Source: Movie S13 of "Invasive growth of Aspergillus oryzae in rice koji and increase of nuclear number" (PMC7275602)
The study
The authors image the koji mold Aspergillus oryzae growing in steamed rice and on minimal medium, and examine its nuclei in living hyphae. They also film nuclei in two other filamentous fungi, Aspergillus nidulans and Neurospora crassa.

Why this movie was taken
It is one of two N. crassa movies made for comparison with A. oryzae. It shows strain N22813A, used to monitor nuclei. Green is the EGFP channel, marking nuclei (the paper does not name the tagged protein). Red is probably the transmitted-light DIC image, judging by the printed label, and shows the hypha outline. Single panel, fluorescence time-lapse with LED illumination; 49 frames, about 5.9 s apart, from 0 to about 4 min 42 s on the printed EGFP clock (each DIC image follows about 2 s later). Scale bar 20 µm. No drug or other treatment is mentioned.

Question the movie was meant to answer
How are nuclei arranged in a hypha of this fungus, and what, if anything, do they do over time?

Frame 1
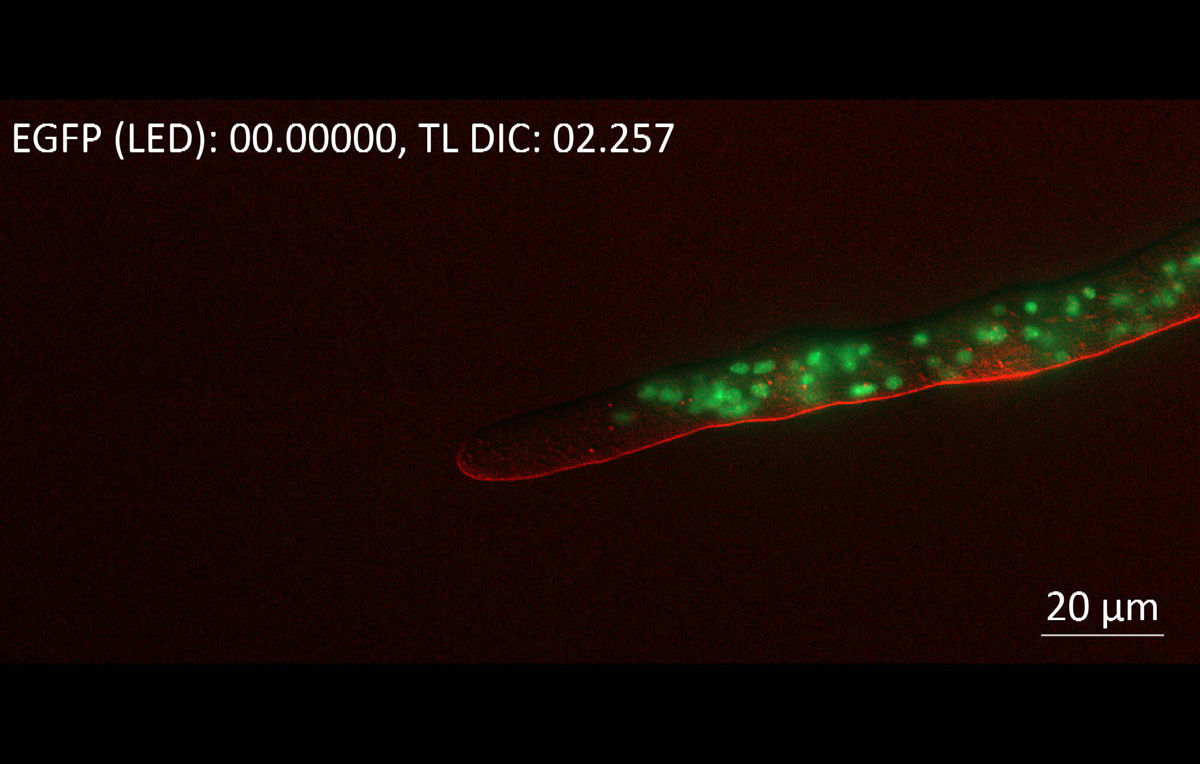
This is the leading end of a Neurospora crassa hypha, a tube that grows only at its tip and holds many nuclei in one shared cytoplasm. In growing hyphae of this species, other work shows secretory vesicles gathering at the Spitzenkörper, a cluster just behind the apex, and fusing there to add membrane and wall. Turgor pushes the tip outward, cytoplasm flows forward through perforated septa, and microtubules with dynein and kinesin help position the nuclei. Nuclei divide out of step with one another and do not hold fixed distances from their neighbours (PMC7600787). The movie asks how the nuclei are arranged and whether they travel, keep their spacing or divide as minutes pass.

At the start, the EGFP-marked nuclei, roughly 2 µm across, are scattered several abreast through a hypha about 10–13 µm wide; this is a crowded, multinucleate compartment rather than a single file. They are densest just behind the front, where some overlap in depth. The apical 28 µm or so holds no nuclei, only fine-grained cytoplasm under a smooth, rounded dome, which fits the nuclear exclusion zone of a tip equipped for growth, although it is longer than the roughly 12 µm cited for this species (PMC5133687). Most nuclei are compact and round to oval, with no obvious synchronous mitosis. One frame cannot show whether the tip is extending or the nuclei are moving.

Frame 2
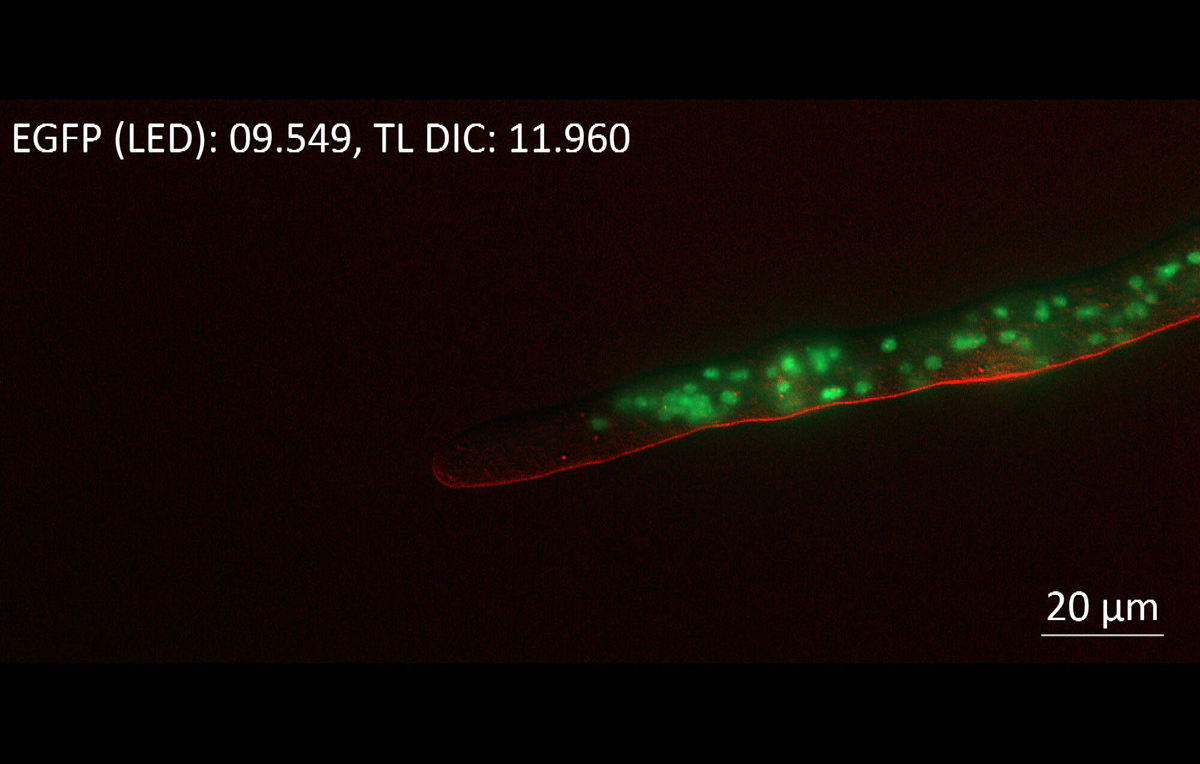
The hypha is growing quickly at its apex, and its nuclei are riding forward with the cytoplasm. In just under 10 s the tip advances about 4 µm (roughly 25 µm/min), while the bends in the side wall further back stay put. This rules out stage drift and fits extension confined to the apex.

Nuclei along the whole visible length move tipward by about 4–5 µm, mostly keeping their neighbours. The pair near the upper wall, the crowded front group and the nuclei well behind all shift together, as do small unlabelled granules ahead of them. That shared motion suggests pressure-driven bulk flow through the tube, with motors on microtubules probably adding the small differences between individual nuclei.

The leading nucleus stays about 28 µm behind the apex, so the nuclear exclusion zone travels with the tip. No nucleus visibly divides; slight changes in shape or brightness could be rotation or movement in depth.

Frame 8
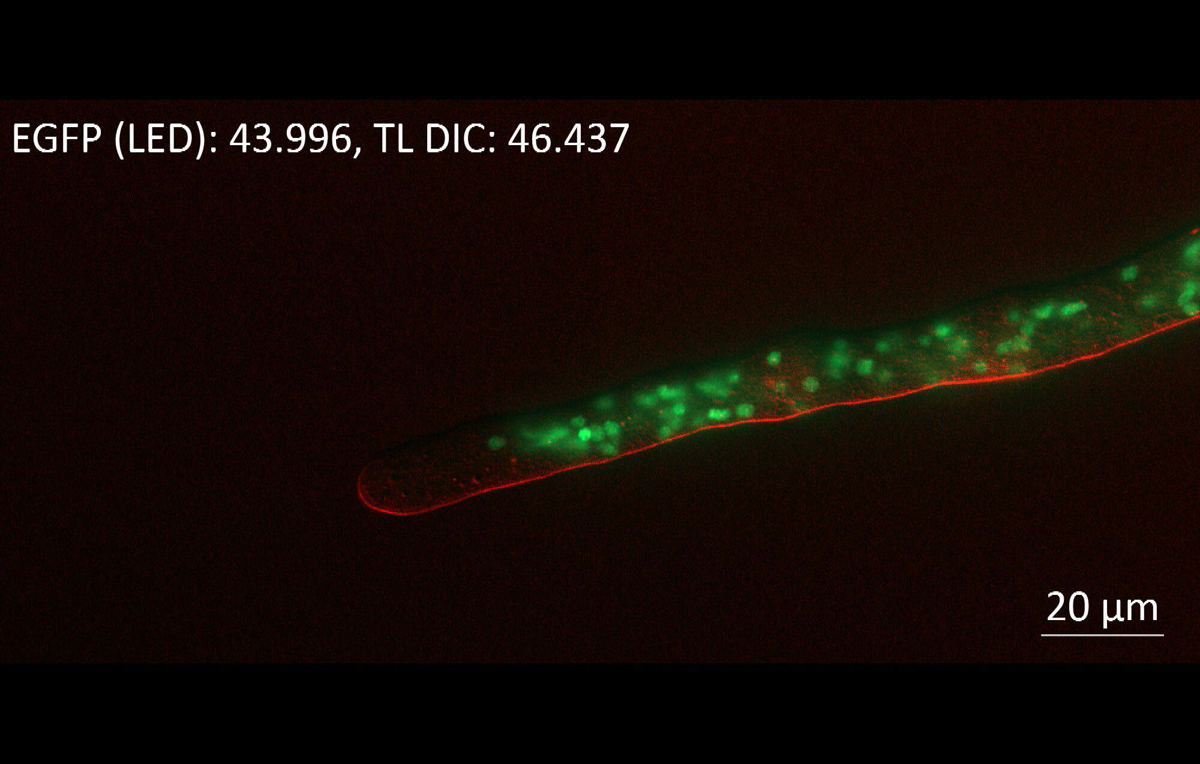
The cytoplasm is now carrying nuclei toward the apex faster than the apex itself extends. Over about 34 s the tip advances roughly 12.5 µm at a steady 22 µm/min. The lone leading nucleus covers about 17 µm, and the pair along the lower wall and the nuclei behind it about 19–20 µm. The nucleus-free zone therefore shortens from about 28 to 23 µm, so the earlier idea that it simply travels with the tip was too rigid.

Most nuclei keep their order, which still favours bulk flow. If that flow is fastest away from the wall, nuclei could outrun the wall-limited average; motor transport could add to this. The apical dome also looks broader, which would take up extra cytoplasm, though a slight focus change could contribute.

Nuclei in the front group overlap and appear drawn out lengthwise, perhaps by shear or microtubule pulling. A nucleus-poor stretch passes behind, so supply is uneven. No clear division appears.

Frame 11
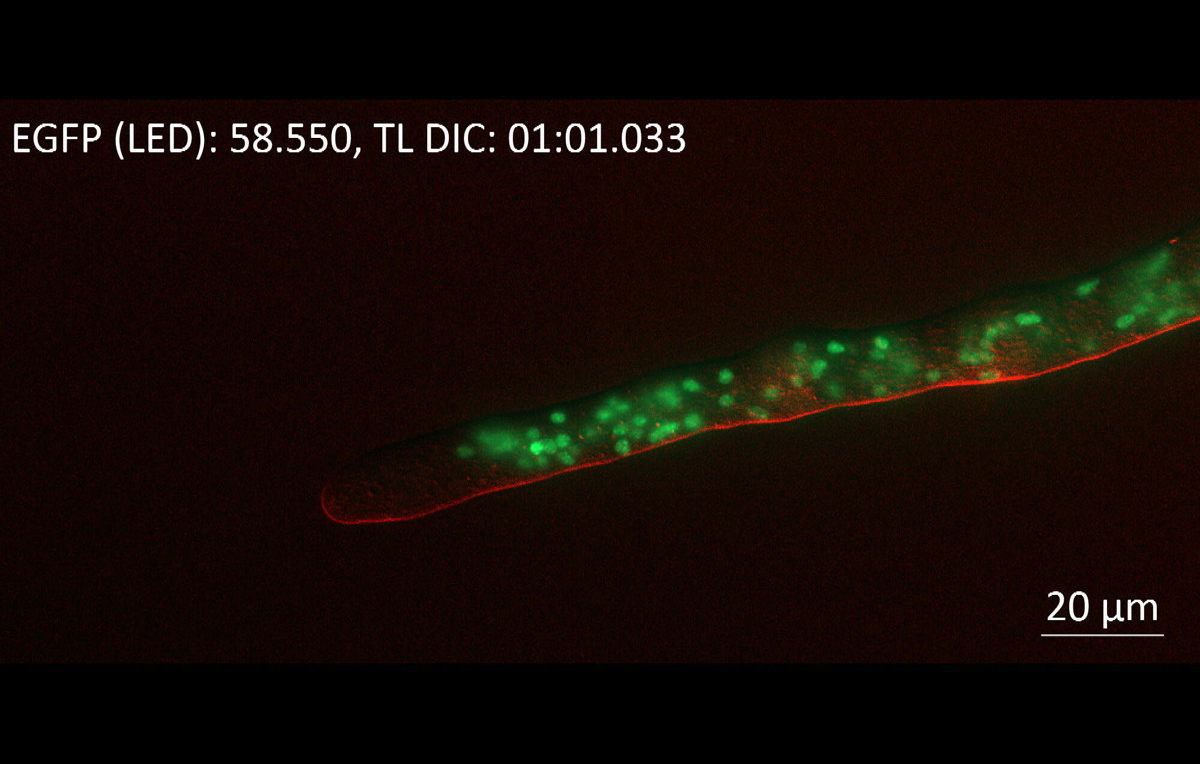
The forward surge of nuclei is easing while the apex keeps growing at a steady pace. The tip adds about 6 µm in 14.6 s (roughly 25 µm/min). The brightest nucleus in the front group covers about 8 µm, but its speed falls from around 40 to about 27 µm/min, and nuclei behind it also slow. Because many nuclei slow together without a matching drop in extension, the change probably lies in the cytoplasmic flow carrying them, perhaps a small shift in the pressure gradient along the hypha.

The leading nucleus lags, moving only about 5 µm, so followers close in and the front group compacts. The nucleus-free zone therefore stops shrinking and holds near 23–24 µm. A vesicle- and actin-rich apex may resist nuclear entry, or this nucleus may sit in slower cytoplasm near the wall; the movie cannot separate these.

The drawn-out front nuclei now merge into an out-of-focus cluster, which weakens the earlier suggestion of stretching by shear or microtubules. No nucleus clearly divides.

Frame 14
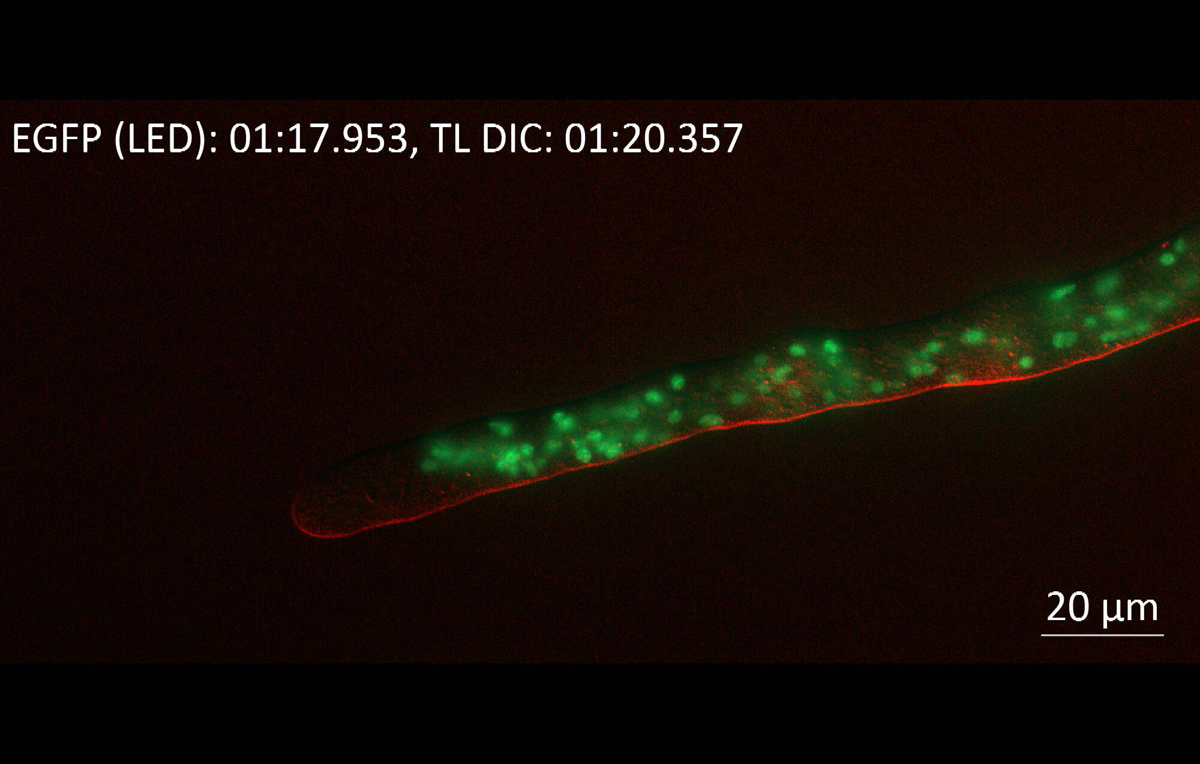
The apex is now slowing as well, so tip growth and nuclear flow are falling together. The tip gains only about 5 µm in 19 s (roughly 16 µm/min), dropping from near 20 µm/min at first to little over 10 by the end. That modifies my earlier account of steady extension. A dip in the pressure driving flow, or slower vesicle delivery and wall loosening at the apex, could each do this, and the movie cannot tell them apart.

Nuclei still travel tipward, mostly by 5–9 µm. The leading one covers about 6 µm, and the nucleus-free zone stays close to 24 µm, which suggests the exclusion zone is maintained even as growth slows.

Individual nuclei differ: one beside the upper wall moves about 9 µm, passing slower neighbours in the front cluster. A simple flow that is slowest at the wall would not predict this, so microtubule motors or uneven streaming may contribute. Outlines shift where nuclei overlap, but none clearly divides.

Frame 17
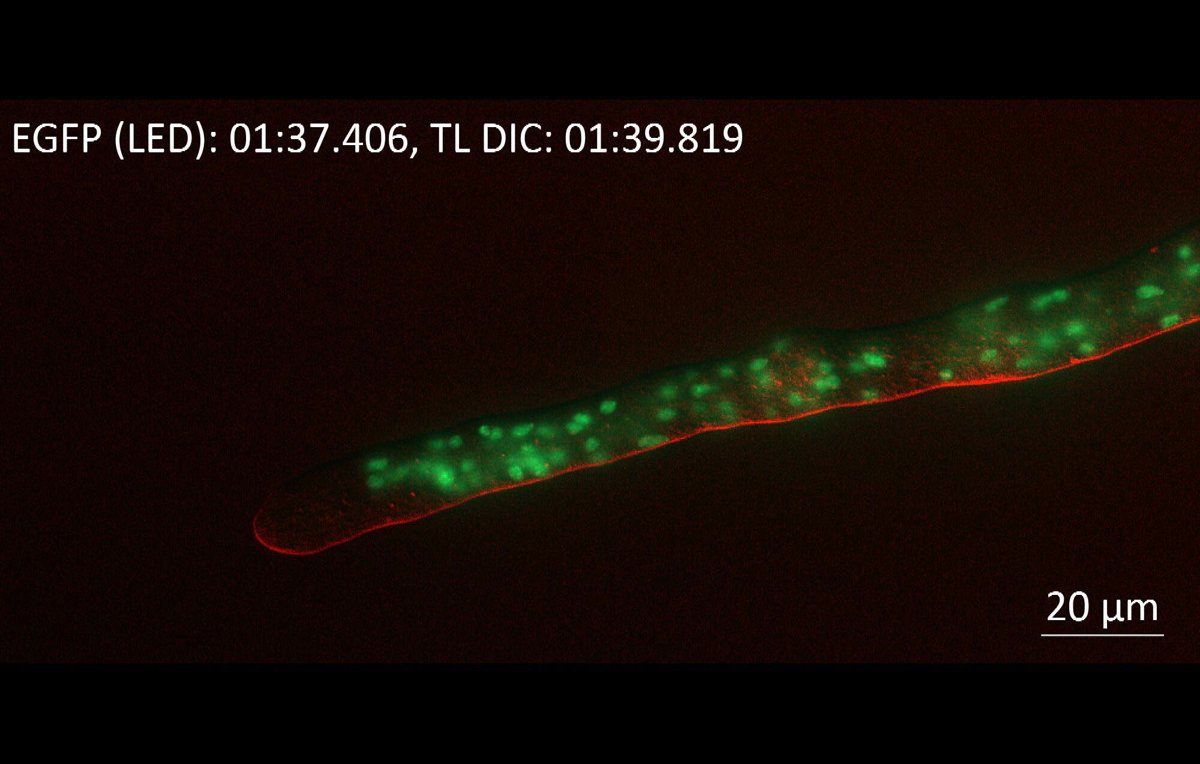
Growth and cytoplasmic flow have both recovered, so the slowdown was a brief dip. The apex advances about 6.7 µm in 19.5 s, rising from near 15 µm/min at first to about 23 µm/min by the end. Most nuclei behind the front group move 10–12 µm and accelerate together, some to around 40 µm/min. That coordinated change again favours a shared driving force, probably a recovering pressure gradient, over motors acting on each nucleus separately.

The leading nuclei go from about 17 to 34 µm/min, gaining on the apex, so the nucleus-free zone shortens from about 24 to 21 µm. Its boundary is therefore looser than I suggested: it seems to depend on the balance between flow and extension as well as any apical barrier.

Near the upper wall, one elongated patch becomes two nuclei about 3 µm apart. This could be a late division, but two overlapping nuclei drawn apart by uneven flow is likelier, since two parts were already faintly distinguishable.

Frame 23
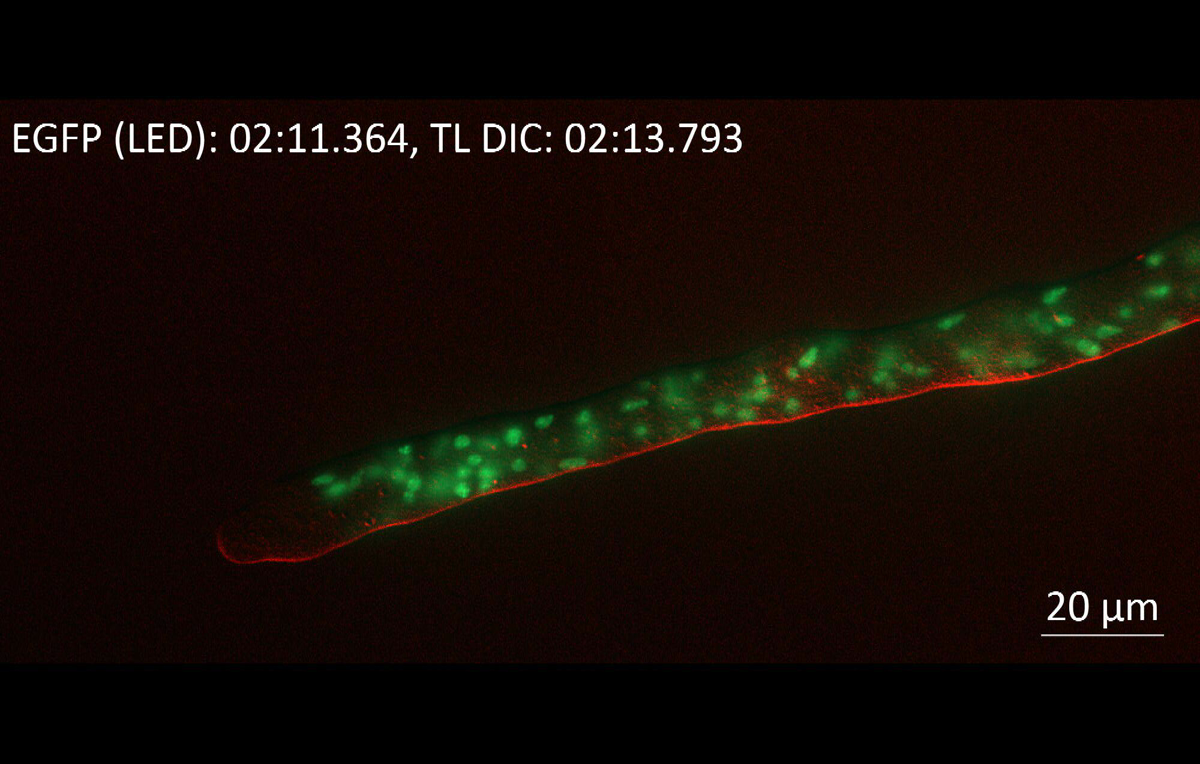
The hypha goes through another, deeper slowdown of growth and forward flow, then restarts. The apex adds only about 6 µm in 34 s: extension falls to about 7–9 µm/min from roughly 1:42 to 2:06, then returns to above 20. Leading nuclei drop to a similarly low speed, nuclei further back fall from over 30 to about 20 µm/min, and all speed up with the tip, so a repeated dip in the shared driving force is plausible. The nucleus-free zone shortens slightly, to about 19–20 µm, further weakening the idea of a fixed barrier.

Well behind the front, near the upper wall, one nucleus becomes tapered, with a thin tail pointing away from the apex, and appears to move 5–6 µm rearward, tail first, before turning forward again while neighbours advance. Bulk flow alone does not readily explain this; a microtubule motor, perhaps dynein, may be pulling it, and could win over the flow more easily while that flow is weak, though a local eddy is possible.

The apical dome swells to nearly 13 µm wide while extension is slow, as if new wall were spread more broadly. It then restarts narrower and slightly redirected, leaving a shallow kink in the lower wall, perhaps because the Spitzenkörper weakened and re-formed or shifted.

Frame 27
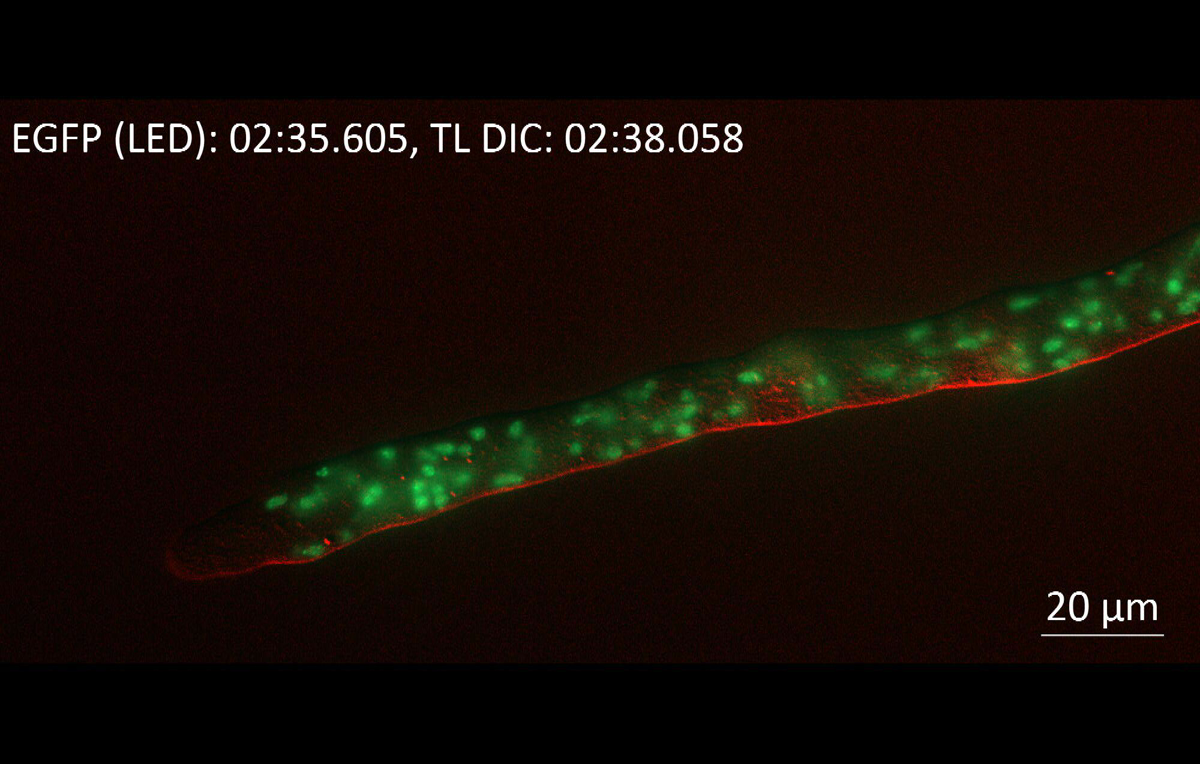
Growth has settled back to a steady pace, while the cytoplasm behind the tip moves in lanes of different speed. The apex adds about 9 µm in 24 s (roughly 22 µm/min, without the earlier stalls). In the front group, nuclei along the upper wall travel about 11–13 µm, but the tight cluster nearer the lower side manages only 6–7 µm, so it is overtaken.

Small unlabelled granules beside each set move at similar local rates. This favours uneven streaming over motors acting on nuclei alone, although motors could still drive or organise the streams.

The leading nucleus slows and covers about 8 µm, so the nucleus-free zone stops shrinking, at 18–19 µm. A second nucleus now sharpens near the lower wall ahead of the cluster; it was already faintly visible, so it has probably entered focus.

Further back, the formerly tapered nucleus travels tipward only about 5 µm, slower than its neighbours, and loses its tail, becoming a longer oval. Its rearward excursion was temporary, though something still holds it back, either slower fluid at the wall or a weak pull. No clear division appears.

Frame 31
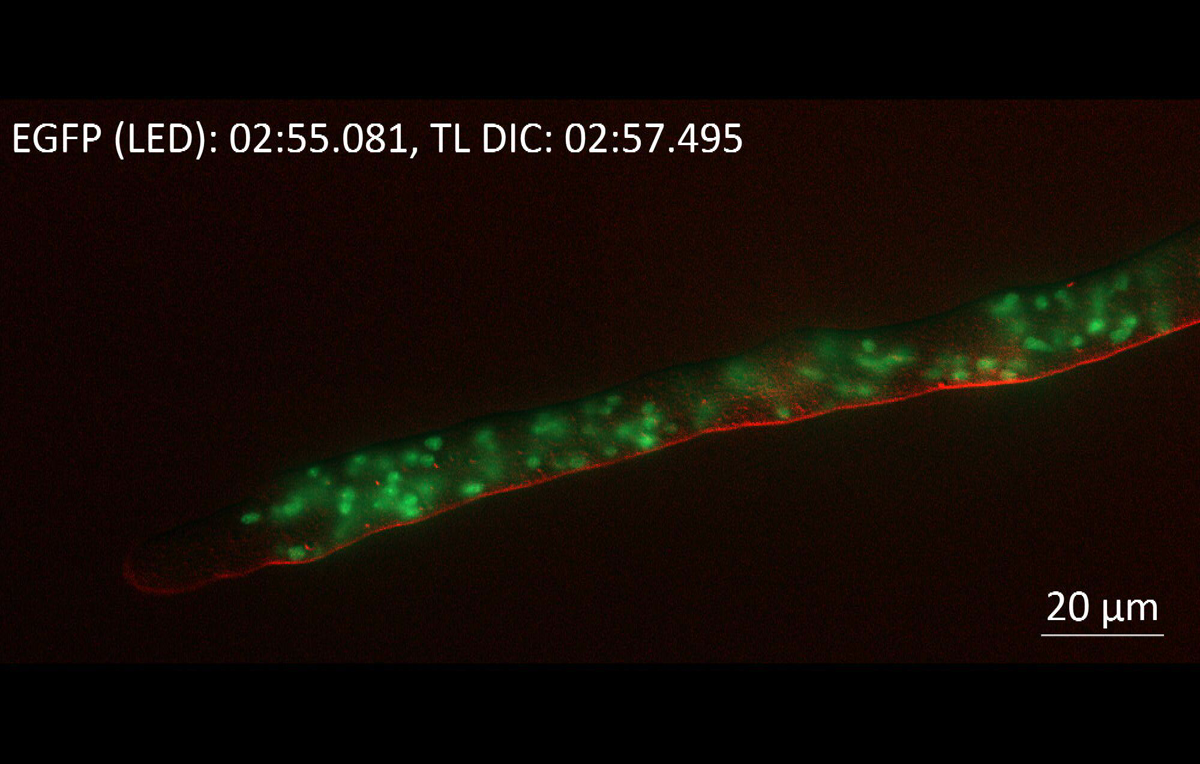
The apex now outruns its leading nuclei, while cytoplasm farther back streams quickly around nuclei that slow or stall. The tip extends steadily, about 7.4 µm in 19.5 s (roughly 23 µm/min), but the leading nucleus covers only about 4.5 µm and the one near the lower wall under 3 µm. The nucleus-free zone therefore lengthens by nearly 3 µm, to about 22 µm, as expected if its boundary reflects the balance between extension and local transport.

Well behind the front, a bright nucleus travels about 14 µm (near 44 µm/min). Ahead of it, an elongated nucleus beside the upper wall advances about 3 µm, then stops and looks rounder, and others slow nearby. Followers close in, while nuclei already past continue tipward, so a loose cluster and a gap form. Slow cytoplasm at the hyphal bend, or microtubule–dynein anchoring, could hold them; the frames cannot distinguish these. Such local stalls may help create the uneven nuclear supply seen earlier. No nucleus clearly divides.

